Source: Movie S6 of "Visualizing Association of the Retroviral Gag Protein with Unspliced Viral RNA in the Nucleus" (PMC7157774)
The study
The authors use fluorescence imaging of cultured QT6 quail fibroblasts to ask where in the cell the retroviral Gag protein and the unspliced viral RNA, which serves as the viral genome, first meet.

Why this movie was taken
An earlier construct labelled both spliced and unspliced viral RNA, so here the 24 MS2 stem-loops were moved to a region present only in unspliced RNA. Live transfected cells express this proviral construct, which also makes wild-type Gag-CFP (red). The MS2 coat protein NES1-YFP-MS2-NLS (green) binds the loops; unbound coat protein is fluorescent too. Sun1-mCherry (blue) marks the inner nuclear envelope, and a thin gray line outlines the nucleus. Untagged wild-type Gag (Gag.ΔPR) is added to help Gag-CFP traffic to the plasma membrane. Confocal time-lapse, one merged panel, a frame about every 2 s; four time points are shown from a recording of about 25 min (printed clock 47.7 to 54.0 s). A white circle marks the region of interest. Scale bar 2 µm.

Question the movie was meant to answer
Where are the Gag and unspliced RNA signals in the circled region relative to the nuclear edge, and does their position change over time?

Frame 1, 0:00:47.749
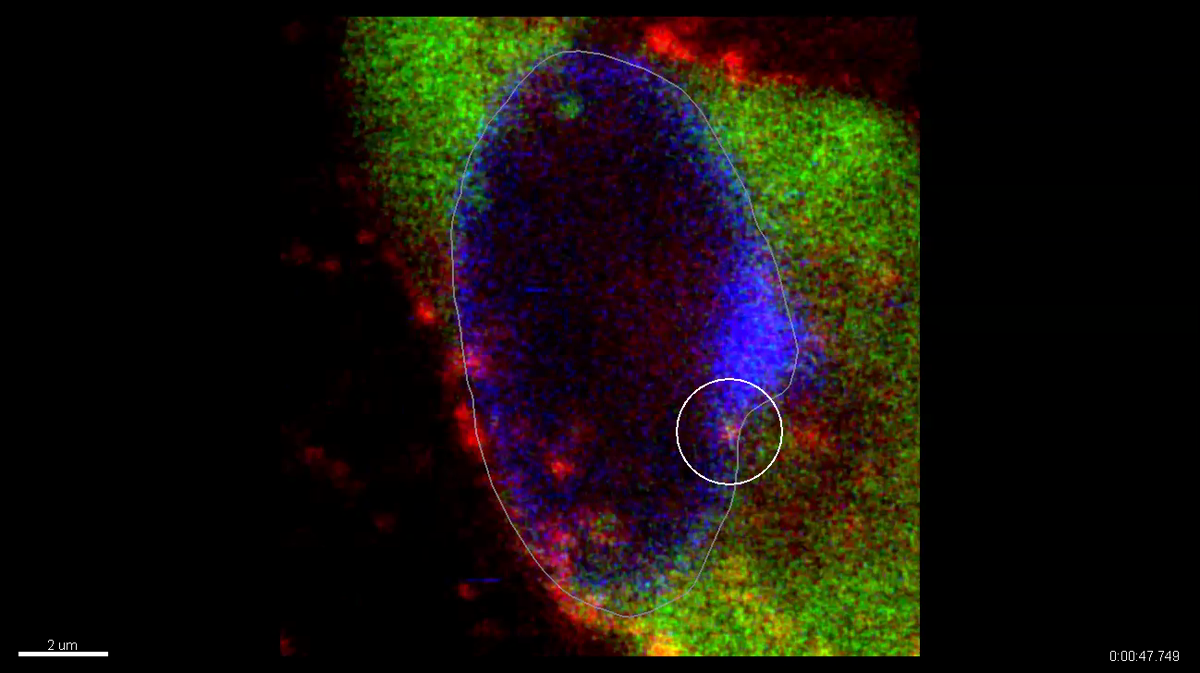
This transfected quail fibroblast is making Rous sarcoma virus Gag and the unspliced RNA that Gag must package as genome. Other work shows that RSV Gag is made in the cytoplasm, enters the nucleus through importins, and leaves through CRM1 before assembling at the plasma membrane. The experiment asks whether Gag can meet its RNA inside the nucleus, with the complex then reaching the envelope.

The coat protein fills the cytoplasm and is sparse in the nucleoplasm, so export appears to outweigh import. That diffuse cytoplasmic pool is probably mostly unbound reporter and cannot be read as RNA; discrete foci are better candidates. One lies near one nuclear pole and a fainter one toward the other, perhaps marking RNA clusters or transcription sites.

Gag-CFP forms bright patches along what is probably the cell edge, consistent with assembly there, plus a few foci within the nuclear outline. Sun1 traces a broad rim, densest in a bulge beside a notch in the nucleus, possibly because the envelope is tilted or folded there. At that notch, in the circled region, a small spot carries both Gag and coat-protein signal just inside the outline, against the Sun1-rich envelope. This places a candidate Gag–RNA complex at the inner nuclear edge, but one optical plane cannot exclude overlap in depth or show movement.

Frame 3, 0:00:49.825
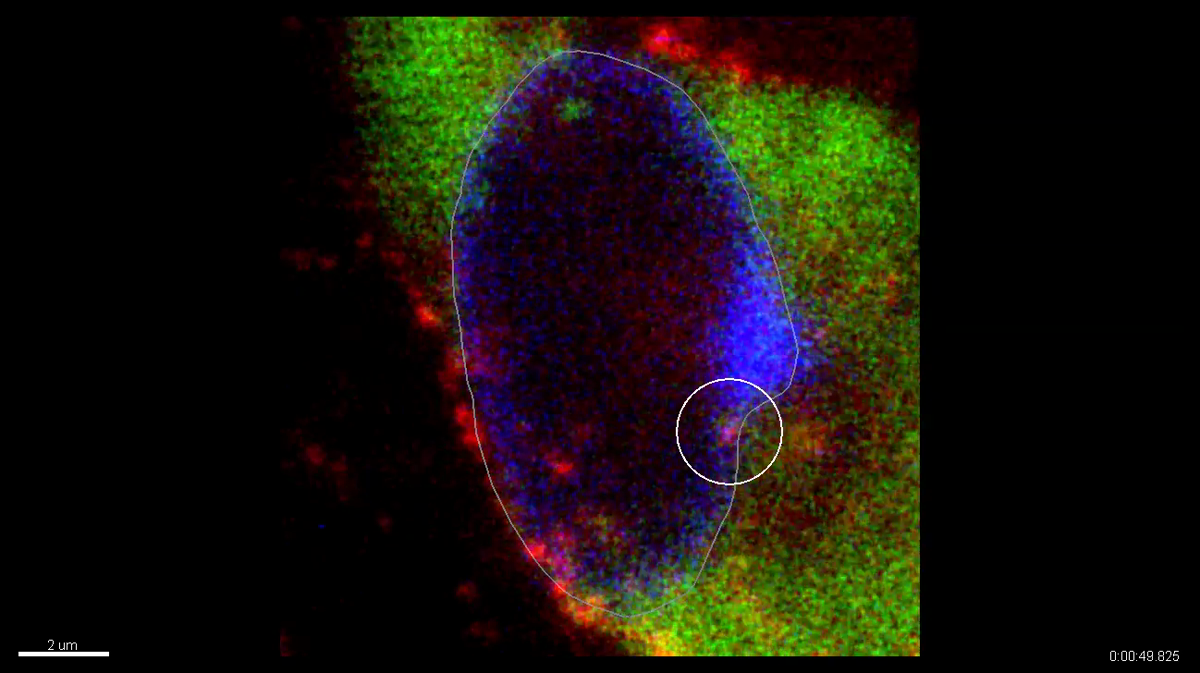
The Gag–RNA candidate at the nuclear notch holds its place at the inner edge of the envelope. After 2 s its Gag signal is still just inside the outline, beside the Sun1-rich bulge, with no displacement beyond the noise. The coat-protein share looks weaker and the spot now reads more as Gag plus Sun1, but a change this small in so faint a spot is no evidence that RNA was released.

In other cells, freely diffusing RNA–protein particles can wander several hundred nanometres in this time, and passage through a pore often takes under a second. Staying put therefore suggests confinement, perhaps docking near a pore or tethering to lamina or chromatin, although a large, slow complex or Gag held in an envelope fold would look similar.

The coat-protein focus near the nuclear pole also persists almost in place, as a chromatin-bound transcription site would. Gag in the cytoplasm outside the notch was already present, so it cannot be read as exported from this spot.

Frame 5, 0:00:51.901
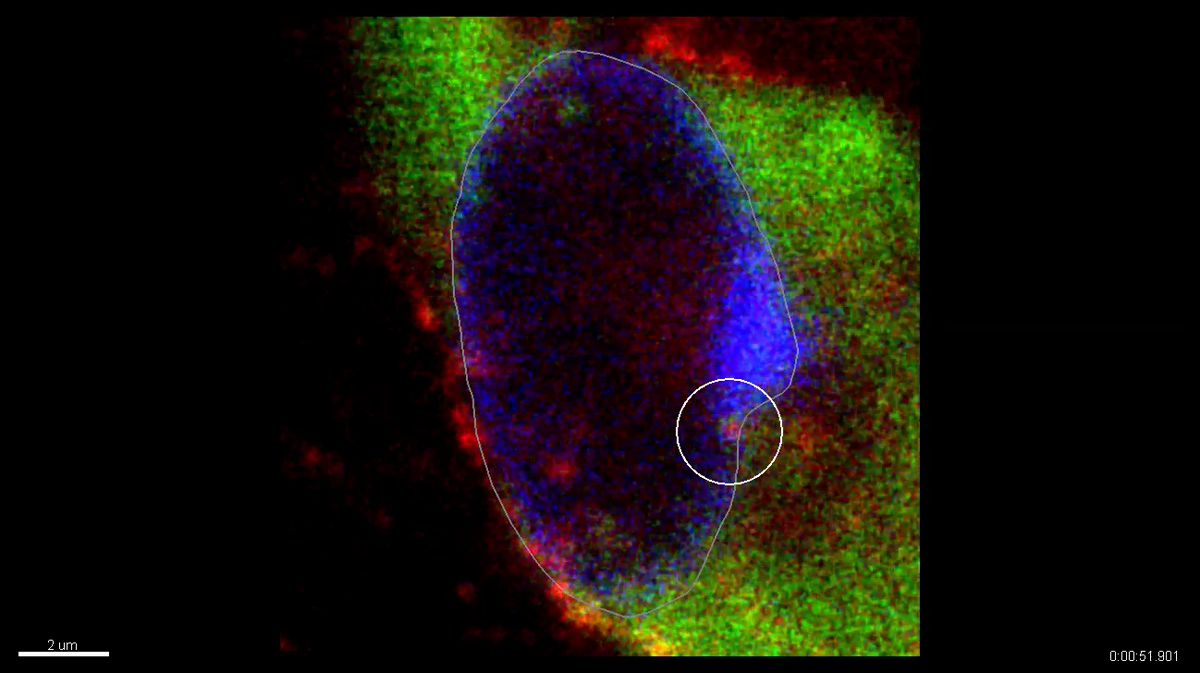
The Gag–RNA candidate stays at the inner nuclear edge for a third time point, about 4 s in all. Its Gag signal still peaks just inside the outline, against the Sun1-rich bulge, within roughly 0.1 µm of where it was, although a little more Gag now lies on the cytoplasmic side of the line than at the start. Coat-protein signal in the spot has not recovered: it is about as weak as 2 s ago, roughly two thirds of its first value, and no stronger than in the cytoplasm next to it. It still exceeds the adjacent inner edge and the deeper nucleoplasm, so RNA is probably still with Gag, but spill-over from the diffuse cytoplasmic reporter could supply part of it.

This persistence favours confinement at the envelope over free diffusion, but it does not tell pore docking from tethering, and no exit into the cytoplasm is seen.

Deeper in the nucleus, the separate Gag focus and the coat-protein focus near the pole both look fainter yet stay in place. Slight focus drift, bleaching or noise could explain that, so it is not evidence of disassembly or of transcription stopping.

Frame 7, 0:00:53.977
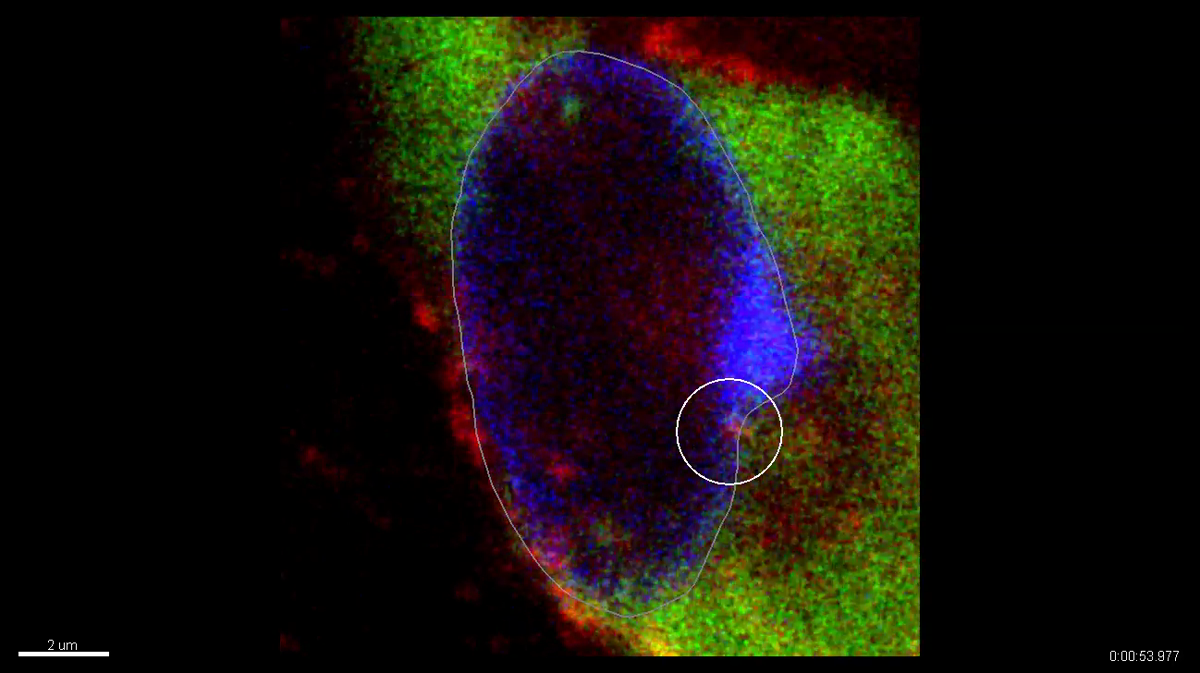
The Gag–RNA candidate now reaches across the nuclear edge, the first visible change in its position. Gag signal, until now concentrated just inside the outline, straddles it: part remains against Sun1, and a second lobe lies in the cytoplasm just outside, where Sun1 falls away. The Gag centre is about 0.15 µm further out than at the start, more than the deeper Gag focus moved, and the nucleus did not drift that far. Coat-protein signal fades inside and strengthens with Gag in the outer lobe. The authors' overlap map of the same seconds agrees: its Gag–RNA spot shifts about 0.4 µm in this last step, from inside the line to just outside it.

This is what a complex passing out through the envelope would look like, after about 4 s held at the inner edge. CRM1-dependent export is the likely route, and such complexes have been filmed crossing the rim in cells with a stable provirus (PMC12421996). Still, the signals are faint, some Gag stays inside, and the cytoplasm holds its own diffuse Gag and reporter. A particle arriving from outside, or movement in depth around an envelope fold, remains possible, and nothing here tests CRM1.

The coat-protein focus near the nuclear pole is bright again in the same place, which supports noise or focus drift as the cause of its earlier dimming. Its fixed position still suits a transcription site. The deeper Gag focus stays put but keeps fading.

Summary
This quail fibroblast makes Rous sarcoma virus Gag and the unspliced RNA that Gag packages as genome. Other work shows that Gag passes through the nucleus, using importins to enter and CRM1 to leave (PMC3856414), before assembling at the plasma membrane. Here Gag lies in bright patches probably along the cell edge, and in a few foci within the nuclear outline. Coat protein fills the cytoplasm, where much of it is probably unbound, so its sparse nuclear foci are the better RNA candidates.

At 47.7 s a small Gag spot with coat-protein signal lies just inside an envelope notch, beside Sun1-rich membrane. The Gag spot holds there at 49.8 and 51.9 s, while its coat-protein signal weakens. At 54.0 s Gag straddles the outline, with an outer lobe on the cytoplasmic side that also carries coat protein. A complex held at the inner edge for about 4 s and then passing outward fits best, probably through a pore. A coat-protein focus near one nuclear pole stays in place, as a transcription site would.

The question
In the circle, Gag and coat-protein signals lie together just inside the nuclear edge, against Sun1, at 47.7, 49.8 and 51.9 s. Between 51.9 and 54.0 s their position changes: Gag becomes about equal on both sides of the line and coat protein becomes stronger outside than inside. The Gag centre ends about 0.15 µm further out than it began, while the authors' overlap spot for the same recording moves about 0.4 µm, from inside the line to just outside it. Overlap is clearest at 47.7 s.

The movie thus supports a Gag–RNA complex at the inner nuclear edge that begins to cross into the cytoplasm. It does not prove export: some Gag remains inside, the signals are faint, the cytoplasm has its own diffuse Gag and coat protein, one plane cannot exclude overlap in depth, and the series ends before the spot moves clear. Where the complex first formed is not shown.

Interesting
1. The cytoplasm facing the notch holds diffuse Gag but only about a third of the coat protein seen in the surrounding cytoplasm in all frames. A centrosome or Golgi stack may occupy this pocket and exclude the reporter, since nuclear notches often house them. The depletion is clear, its cause a guess. Test: pericentrin and Golgi markers, then nocodazole.

2. Sun1 is concentrated in one bulge beside the notch. The envelope may be folded or tilted there, or overexpressed Sun1 may accumulate. The enrichment is certain, its meaning is not. Test: z-stacks with lamin and pore markers, in cells with and without virus.

3. Nuclear foci seem to differ in composition: the polar coat-protein focus shows little Gag, while a separate Gag focus shows little coat protein. Gag may bind only some RNA, or touch transcription sites only briefly, as later live imaging found (PMC12421996). Confidence is low because signals are weak. Test: intron-type smFISH for unspliced RNA with Gag imaging, and reporter without MS2 loops.

